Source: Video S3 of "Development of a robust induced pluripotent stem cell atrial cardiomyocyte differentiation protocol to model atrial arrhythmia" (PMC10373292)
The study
The authors compare ways of turning human induced pluripotent stem cells into atrial-like heart muscle cells, changing the timing of retinoic acid and the growth factor doses. They measure the electrical behaviour of the resulting beating sheets and test how they respond to very fast pacing.

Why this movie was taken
It belongs to the fast-pacing test. Monolayers of atrial cardiomyocytes in 6-well format were paced at 10 Hz for 30 s, and calcium transients were imaged (the calcium dye in the methods is Cal 520; 10x objective, 5 ms per frame, 512 x 512 pixels). The movie is not raw fluorescence: the signal was normalised, filtered and converted to instantaneous phase (Hilbert transform). Colour therefore shows the point reached in the activation cycle, not brightness; no colour key is visible. White marks labelled PS with a number are phase singularities detected by software. Single panel; side-axis numbers are probably pixels. No clock or scale bar; playback speed and cell line are not stated.

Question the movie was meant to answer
How is activity organised across the monolayer after fast pacing, and where are phase singularities and how do they behave over time?

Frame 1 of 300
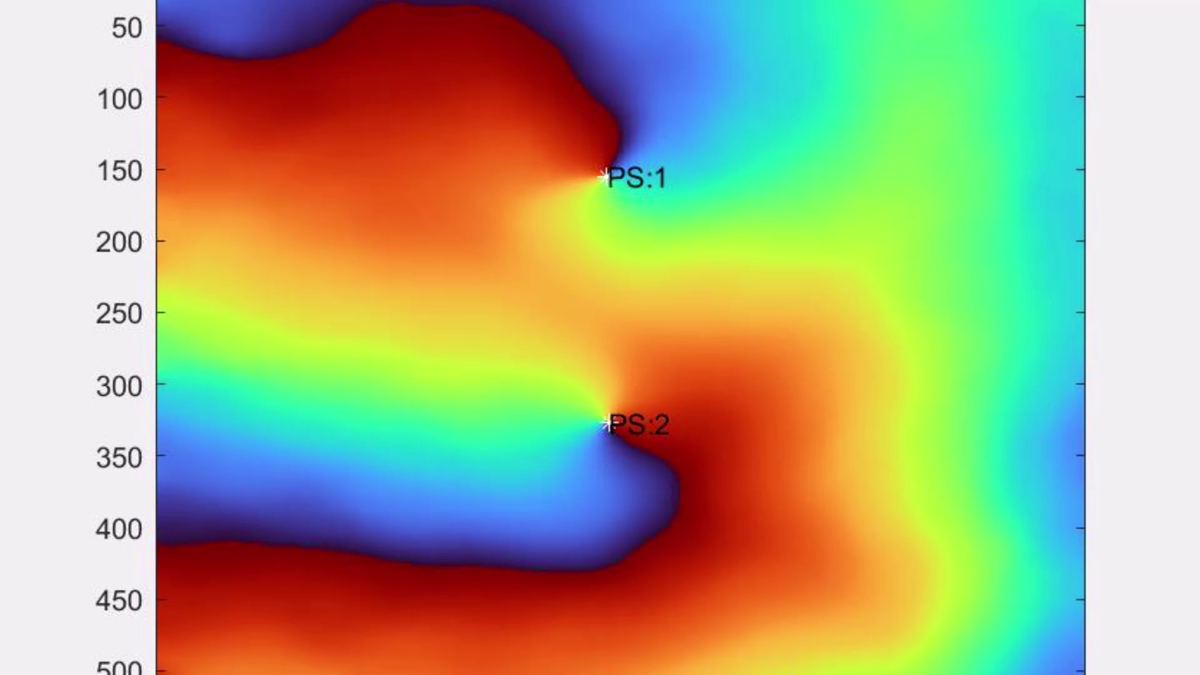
This is a sheet of human iPSC-derived atrial cardiomyocytes coupled electrically, mainly through gap junctions. Normally each action potential opens L-type calcium channels, the sarcoplasmic reticulum releases more calcium, and SERCA and the sodium-calcium exchanger then clear it; current passing to neighbours carries excitation across the sheet as one orderly front, with refractory tissue behind. Cal 520 follows that calcium cycle, here converted to phase, so electrical activation is inferred. Pacing at 10 Hz leaves cells little time to recover. Where a front meets refractory or poorly coupled cells it can break, and its free end can curl into re-entry, the mechanism proposed for rotors in atrial fibrillation. The experiment asks whether such circuits form and how they behave.

The sheet is already out of synchrony: neighbouring regions occupy different stages of the calcium cycle, and all stages converge at two singularities, PS:1 and PS:2. Around each, phase advances in the same rotational order, so they share a handedness rather than forming the mirror-image pair expected from a single wavebreak; any partners may lie outside the field. Cells on the side away from the long phase boundaries vary more gradually. This arrangement suggests two re-entrant waves, but rotation and its direction must be tested in later frames.

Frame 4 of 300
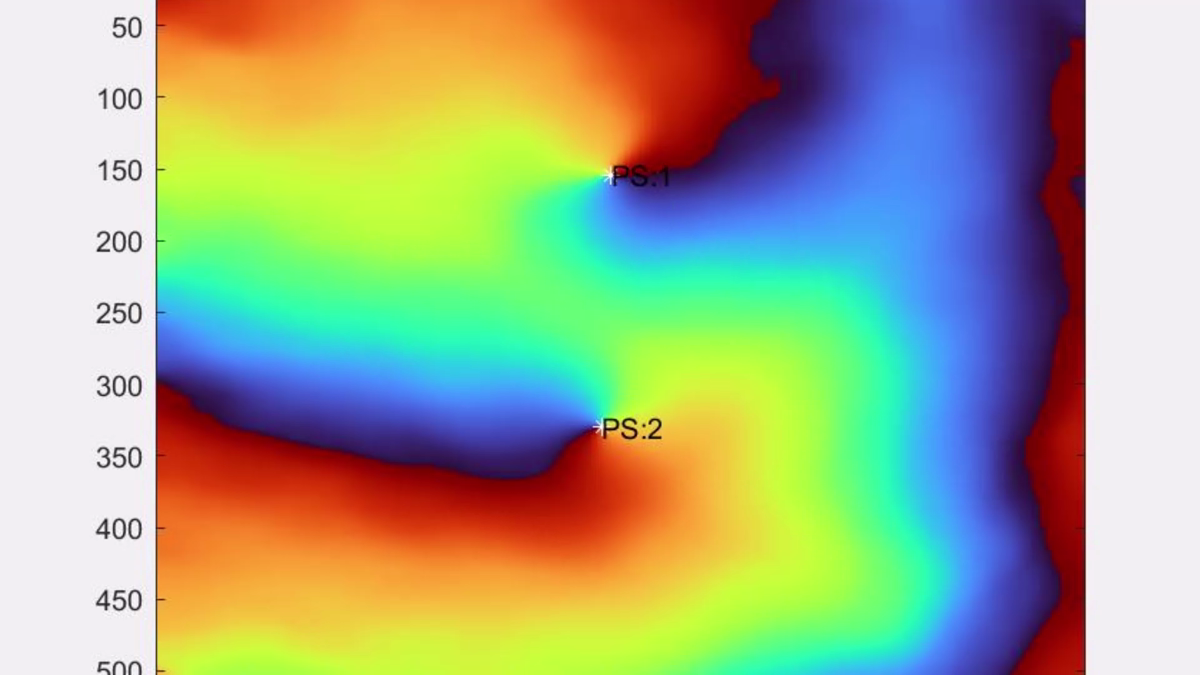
Both circuits are turning, which supports re-entry over a fixed patchwork of out-of-step cells. Tissue around PS:1 and PS:2 advances through its cycle in sequence, carrying the phase boundary clockwise by very roughly a quarter turn at each, while the singularities barely move. Clockwise rotation at both confirms their shared handedness. Each arm probably survives because cells ahead have recovered enough to fire when current reaches them through gap junctions; short action potentials in atrial-like cells would help, but neither is measured here.

PS:2's arm sweeps through the neighbouring tissue toward PS:1's territory. Meanwhile a second boundary enters at the far margin, on the side toward which PS:1's arm is heading. These two now face each other across late-phase cells; if both are excitation fronts, they should collide and cancel, since each leaves refractory tissue behind. The entering front's source lies out of view. Less than one turn cannot show that the rotation is sustained.

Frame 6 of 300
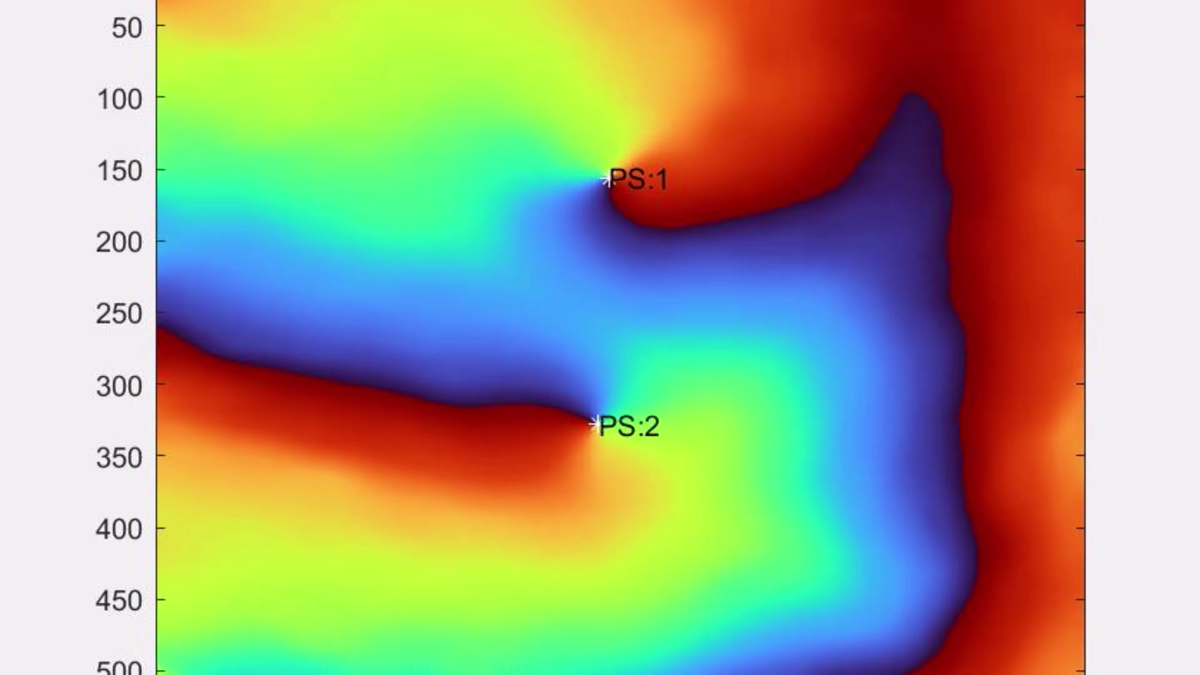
PS:1's arm and the front from the far margin have begun to collide, as the last note predicted. The late-phase cells between them narrow to a strip, then enter the next cycle beyond PS:1, where the strip's end closes. Two opposing waves have probably cancelled there, each meeting cells the other had just made refractory. The phase boundary need not mark the exact electrical upstroke, so near-simultaneous activation of that strip could also contribute.

The surviving parts of both fronts now form one continuous boundary with a sharp cusp, running from PS:1 to the far side. It is closing on the late-phase cells between its two limbs, so the marginal front is now joined to PS:1's circuit rather than merely facing it.

The collision leaves both cores intact. PS:1 and PS:2 hardly shift while their arms keep turning clockwise, PS:2's reaching further into the tissue between them. A full turn is still not shown.

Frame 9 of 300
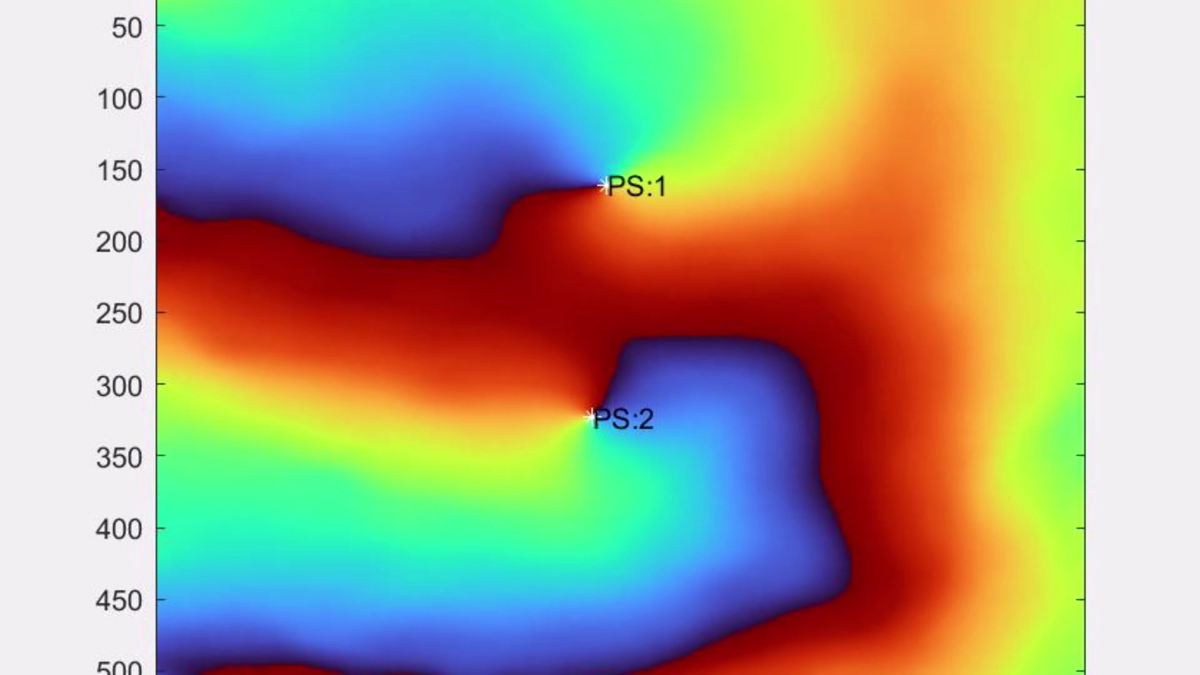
The two circuits have now collided with each other and exchanged outer arms. Because PS:1 and PS:2 turn the same way, their fronts run in opposite directions through the tissue between them. The late-phase cells there shrink to a narrow neck, then all enter the next cycle, probably because the fronts cancel against each other's refractory wake. The surviving pieces rejoin: PS:1's boundary now continues into the outer part of PS:2's former arm, while PS:2's runs into the front that came from the far margin.

Each core survives and its arm swings on clockwise by roughly another quarter turn, so losing the middle of both arms does not stop re-entry. The singularities shift only slightly, suggesting stable cores, though anchoring cannot be distinguished from free rotation yet.

PS:2's arm and the marginal front now enclose a pocket of late-phase cells beside PS:2, where the next collision is likely. A complete turn remains unproven.

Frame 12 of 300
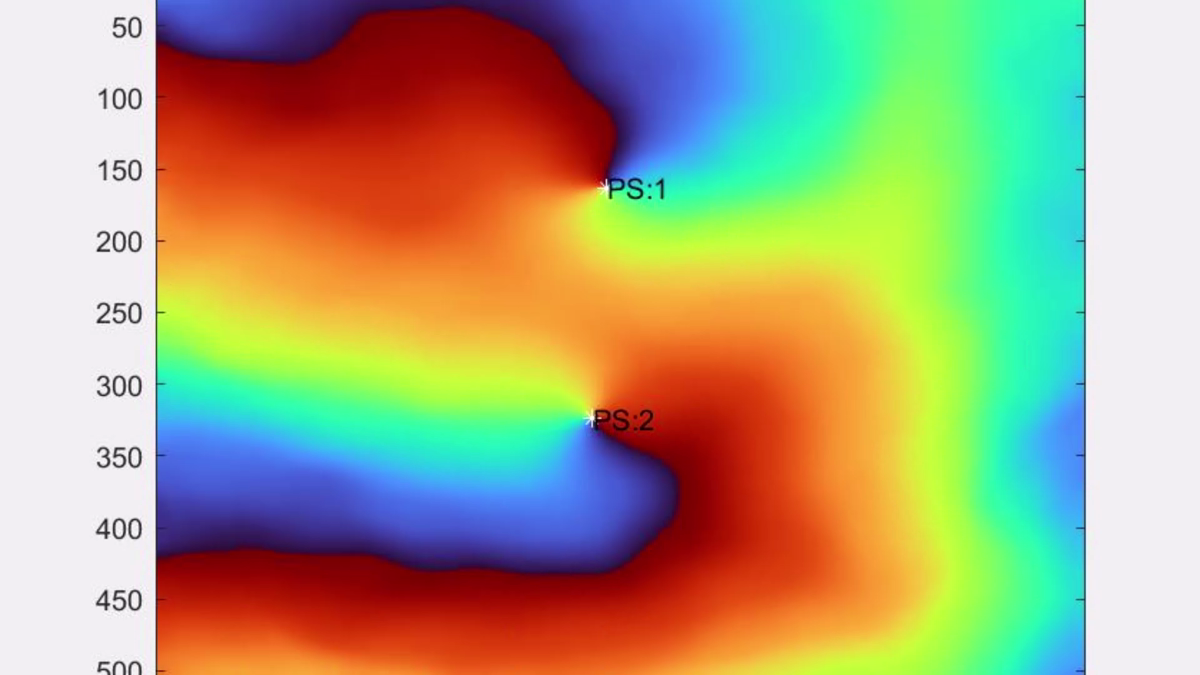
Both circuits keep re-entering and turn clockwise by roughly another quarter turn while their cores hardly move. Cells around PS:1 and PS:2 again pass through the cycle in sequence, and PS:2's arm swings past the side of its core into the pocket of late-phase cells. That pocket does not pinch off like the earlier strips. Instead its closed end retreats and its corners round off as one continuous front consumes it from three sides, so the expected collision is proceeding as a gradual merging at the bend. Converging gap-junction current from several activated neighbours probably speeds recruitment in those corners, as known for concave wavefronts.

PS:1's arm advances unevenly toward the near edge of the field, perhaps reflecting local differences in coupling or recovery. Meanwhile cells at the far margin move into late phase, probably regaining excitability before the sweeping arm arrives. Rotation now averages about a quarter turn per three frames; a complete turn still needs confirmation.

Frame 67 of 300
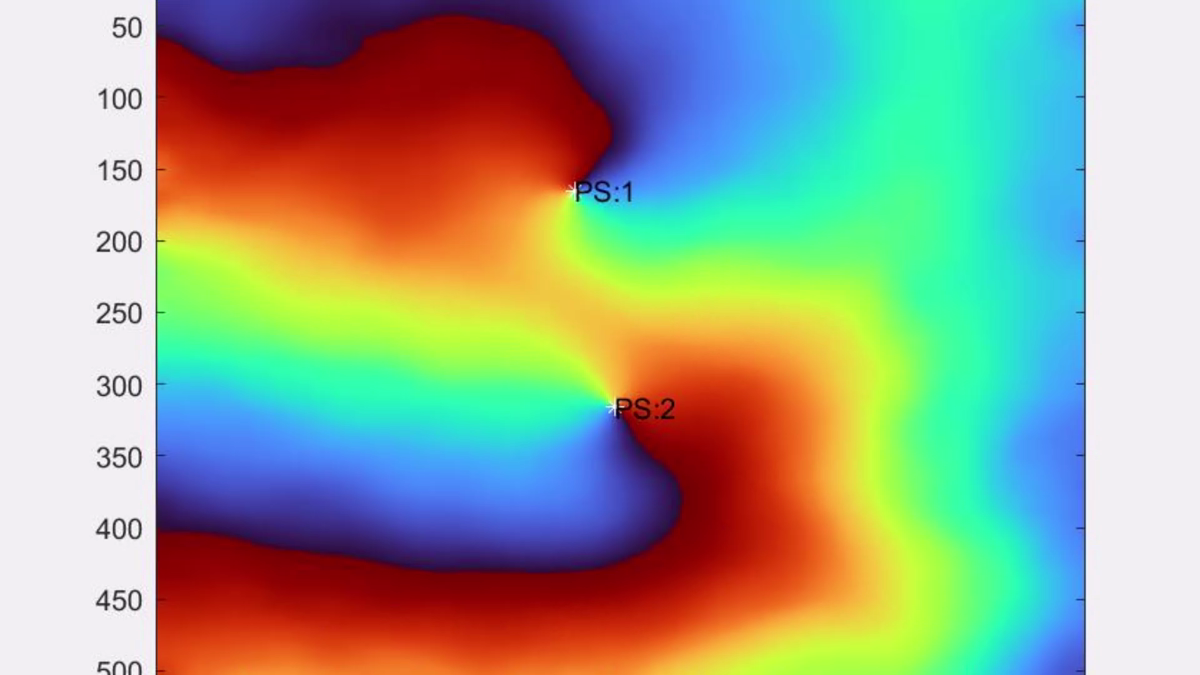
The sheet sustains stable re-entry: PS:1 and PS:2 now each complete a full clockwise turn, so the rotation left unproven earlier is confirmed. A turn takes about eleven movie frames, so roughly five fit into this interval, and the tissue returns to nearly the same phase map. Each front probably keeps meeting cells whose sodium channels and calcium stores have recovered just enough to fire again.

The collisions recur in the same places. The marginal front arrives once per turn, meets PS:1's arm, and the two circuits then exchange arms between their cores. That front therefore seems locked to their rhythm, either from another source out of view or from waves returning around it.

PS:1 and PS:2 have shifted slightly in opposite directions but remain in the same small territories. Local differences in coupling or recovery probably hold them there, although stable unanchored rotors would look similar. The true rotation rate cannot be read from playback.

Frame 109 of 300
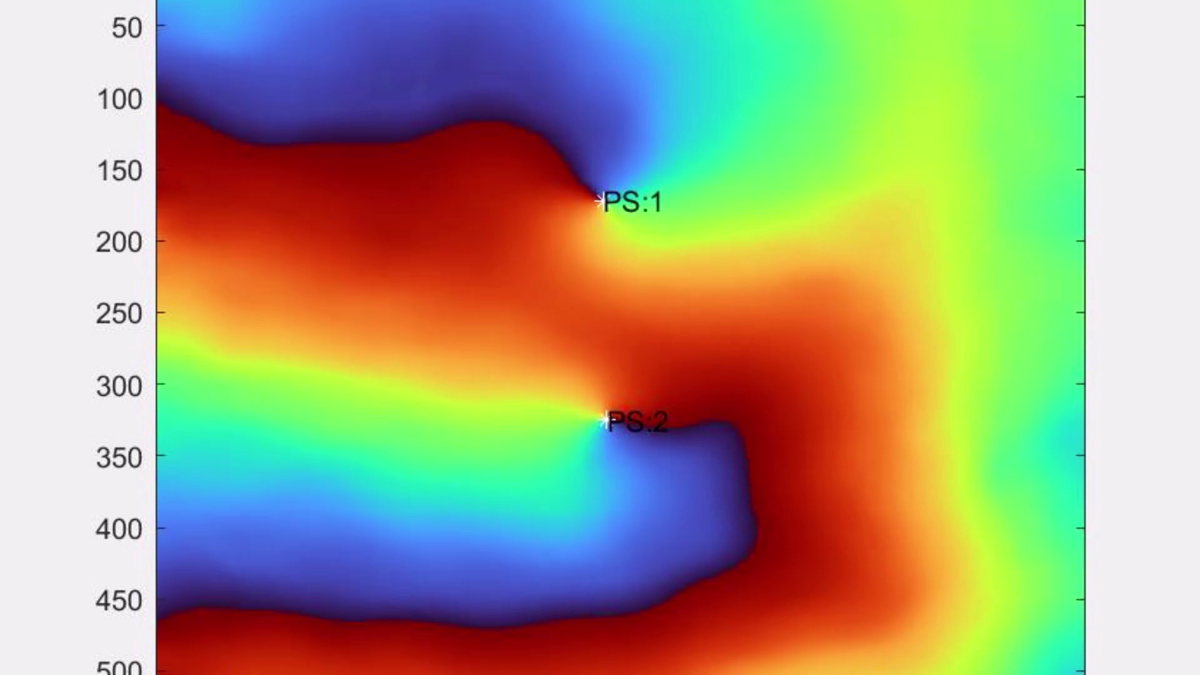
Re-entry has settled into a steady, repeating state. PS:1 and PS:2 still turn clockwise, one turn per roughly eleven frames, nearly four turns over this interval. No new singularity appears, neither circuit terminates, and the arms exchange at the same step of each turn, so both remain locked to the same rhythm.

Both cores wobble back and forth once per turn, by about as much as they moved since the last note. The small opposite shifts I described there therefore need not mean drift; each tip probably circles a small core.

Cells along the far margin enter the next cycle almost together, after which the front creeps inward much more slowly toward PS:2. The margin is probably met broadside by an incoming wave. Weaker coupling or incomplete recovery may slow the front deeper in, but neither is measured. Because this unevenness recurs, fixed regional properties of the monolayer are more likely than chance, although the repeated collisions also shape it.

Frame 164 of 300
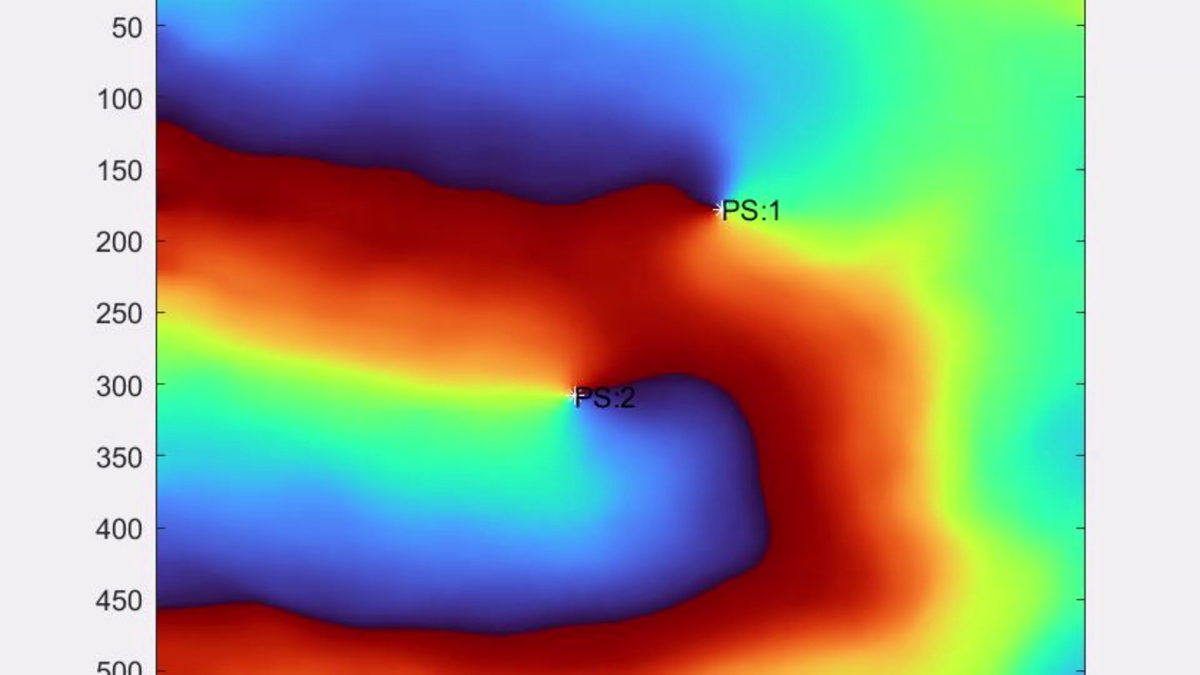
Re-entry persists at the same rhythm, roughly five more turns at about eleven frames each, but PS:1's circuit changes its seat. Its core shifts toward the far margin by roughly an eighth of the field's width. It creeps there over about two turns, moving fastest just before frame 134, then falls back a little and returns. This exceeds the once-per-turn wobble. PS:2 also wanders, first away from PS:1 and then back, but over a shorter distance. This weakens my earlier idea that local properties hold both cores: PS:1, at least, is not firmly anchored. A gradient in recovery or coupling, or repeated collisions with the marginal front, could have displaced it.

The software marks a third singularity, PS:3, in the far-margin corner for frames 136–138 only. The companion fluorescence recording is dim there, so this is probably noise.

The marginal front still meets PS:1's arm and the circuits still exchange arms, so the pattern tolerates the move. On its way from the far margin to PS:2 the front slows for several frames, then accelerates. Cells in that slow zone are probably weakly coupled or incompletely recovered, although filtering makes local speed only approximate.

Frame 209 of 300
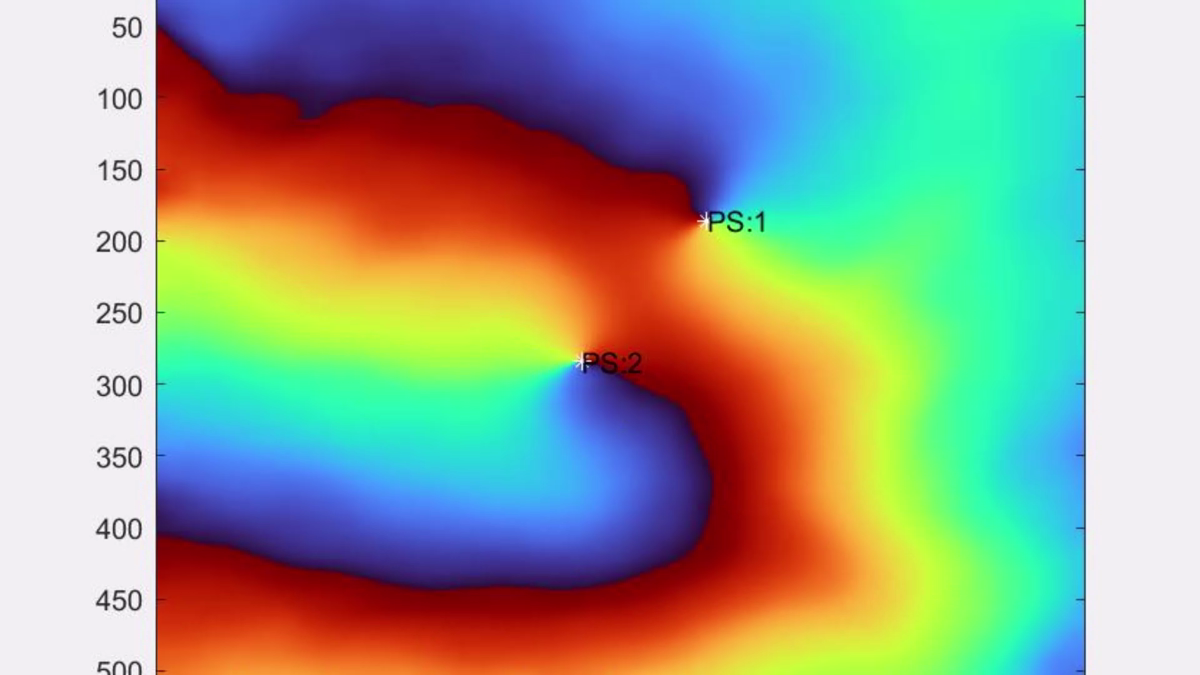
Re-entry persists for about four more turns, still clockwise and still at about eleven frames each, so the sheet neither recovers its synchrony nor breaks into more circuits. The cores themselves swing apart and then together. PS:1 moves still farther toward the far margin while PS:2 backs toward the near one, so their separation grows by roughly a sixth until about frame 187. Both then return. At matching points of the turn they end about a quarter closer than at the start, because PS:2 has also shifted toward PS:1.

This out-and-back path is meander over several turns, larger than the wobble within one turn, and argues against steady drift. Uneven recovery around each tip probably steers it. Fronts still cancel between the cores. Two circuits of the same handedness cannot annihilate each other, so approach alone should not end re-entry.

The far margin again fires early and in patches, with a small group of cells roughly level with PS:2 leading the rest by about one frame. A wave arriving from outside probably enters there first, though a local source cannot be excluded.

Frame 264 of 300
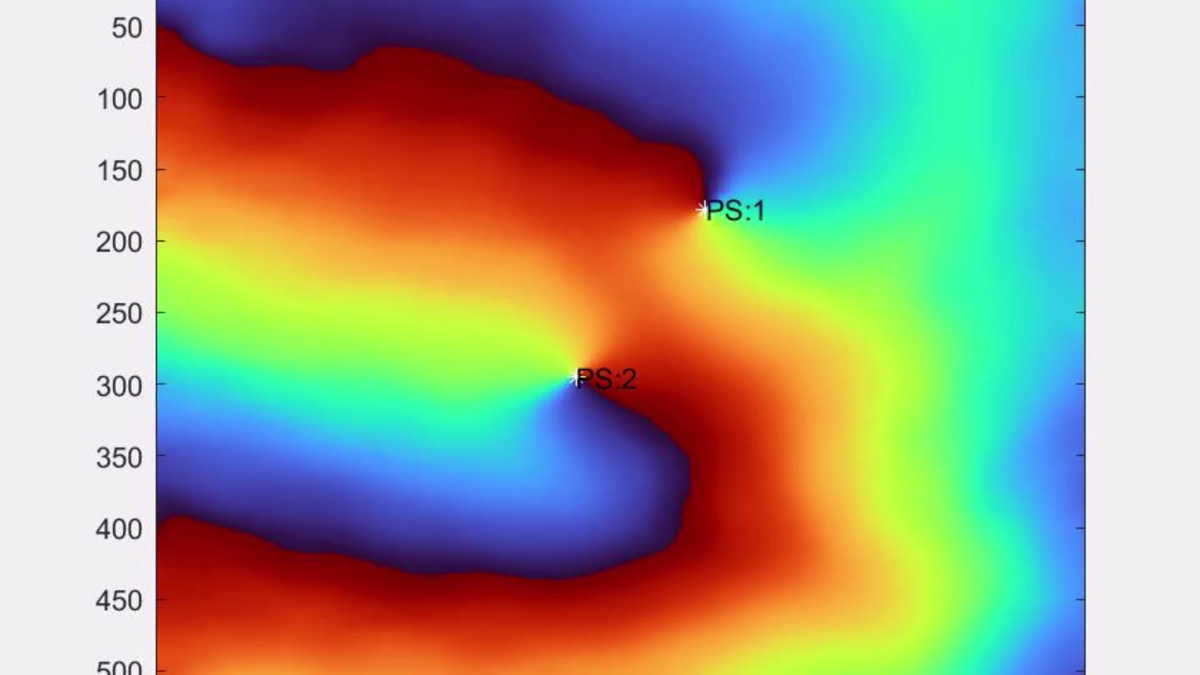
The sheet completes about five more clockwise turns, still at roughly eleven frames each, so re-entry is sustained even though its cores are mobile. No circuit ends, no singularity is added, and the marginal front still collides with PS:1's arm before the cores exchange arms.

PS:1 and PS:2 stay close together through the whole interval. At a matching stage of the turn they end only about a seventh farther apart, recovering less than half of their earlier approach, and the gap rises and falls from one turn to the next. PS:1 keeps its seat apart from wobble. Continued closeness without merging or loss fits two circuits of the same handedness. Each tip probably turns slightly differently as neighbouring cells recover unevenly, since repeated collisions can reset their recovery.

Cells roughly level with PS:2 still lead along the far margin, and the front still slows between that margin and PS:2. Because these features outlast the shifts of the cores, regional coupling or excitability, or a constant outside wave, probably shapes them, although neither is measured.

